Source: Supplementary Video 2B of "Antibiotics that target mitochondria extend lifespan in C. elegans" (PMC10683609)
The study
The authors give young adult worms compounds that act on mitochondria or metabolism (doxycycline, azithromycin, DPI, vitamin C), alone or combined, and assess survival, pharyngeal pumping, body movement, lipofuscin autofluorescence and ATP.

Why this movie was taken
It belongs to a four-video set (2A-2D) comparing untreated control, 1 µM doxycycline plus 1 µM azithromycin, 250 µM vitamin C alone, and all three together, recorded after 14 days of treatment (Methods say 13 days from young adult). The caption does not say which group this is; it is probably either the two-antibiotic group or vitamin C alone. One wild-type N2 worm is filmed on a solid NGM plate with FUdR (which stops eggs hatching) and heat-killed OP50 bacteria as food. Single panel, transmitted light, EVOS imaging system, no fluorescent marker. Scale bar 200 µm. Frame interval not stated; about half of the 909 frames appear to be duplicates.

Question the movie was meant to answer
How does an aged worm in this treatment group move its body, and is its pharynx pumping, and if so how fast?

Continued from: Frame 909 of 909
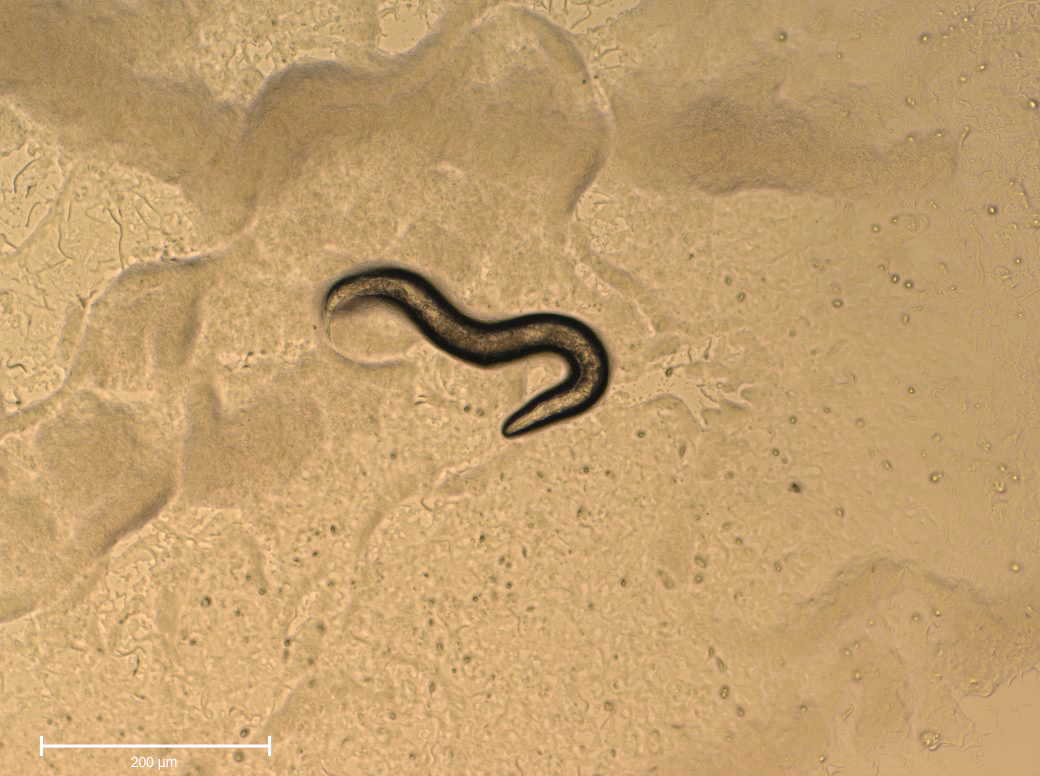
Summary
C. elegans* crawls when head circuits start alternating bends and ventral cord motor neurons pass them tailward through the body-wall muscle, which pushes against the agar. In this worm the head part of that system still works, and the trunk creeps forward, but only in short, slow bouts. The frame interval is unknown, so times are frame numbers.

The head swings to one side by frame 115, and this bend enters the neck by frame 229 but is erased when the head switches back by about frame 266. The head then curls deeply (frame 373), and by frame 487 that bend has become a tight neck turn while the midbody bends have shifted tailward. The head flicks away by frame 601, extends by frame 715, then swings back towards the midbody by about frame 856 and holds. Meanwhile the trunk slides forward through its own bends, mainly in frames 115-487 and 601-715, by about 9% of body length in all. The unfolding tail hook takes up this advance while the tail tip stays in its groove. Head-to-tail coupling is therefore present and produces thrust, but intermittently. Foraging on food could look similar.

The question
The movie answers the question partly. Body movement is clear: the worm is alive, makes repeated head reversals (frames 1-115, 254-266, 582-625 and 810-856) and creeps forward slowly, but makes no brisk crawl. For comparison, the worm in companion movie 2A, probably the untreated control, carries its trunk about a third of a body length in its first 225 frames, if the frame intervals match; the worm in 2D stays nearly in place. The grinder of the pharynx is not resolved and the faint lines of the anterior pharynx show no clear beat, so pumping can be neither confirmed, excluded nor counted. With one worm per group and uncertain treatment labels, reduced movement cannot be assigned to age, drug or normal dwelling. No real speed can be given without the frame interval.

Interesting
First, the head often holds a bend, then switches side quickly. This could reflect a slowed version of the threshold-switching head oscillator proposed for crawling worms [PMC8560089], with muscle speed spared. I am moderately sure of the pattern, less of the cause. Calcium imaging of SMD, RMD and head muscle, with a known frame rate and young controls, would test it.

Second, tissue slides forward through a neck turn that hardly moves on the lawn, whereas the flatter midbody bend drifts back, so only about half of that bend's tailward movement becomes forward progress. I am fairly sure of the forward slide, less of the exact share lost to slip. Shallow bends gripping the agar poorly, weak posterior force or a tail held by the lawn could explain it. Moving the worm to a fresh plate, touching its tail, or optogenetically stimulating posterior muscle would separate these.

Third, by the scale bar the worm is about 0.4 mm long. The worms in 2A and 2C measure about 0.65 mm and the one in 2D about 0.45 mm with the same bar. A miscalibrated bar could explain why all are short of 1 mm, but not why this worm is only about 60% as long as two of its companions while nearly as wide. Stunted growth, shrinkage with age or treatment, or a sustained contraction are possible. Imaging a stage micrometer and measuring many worms from all four groups, from the start of treatment, would settle it.

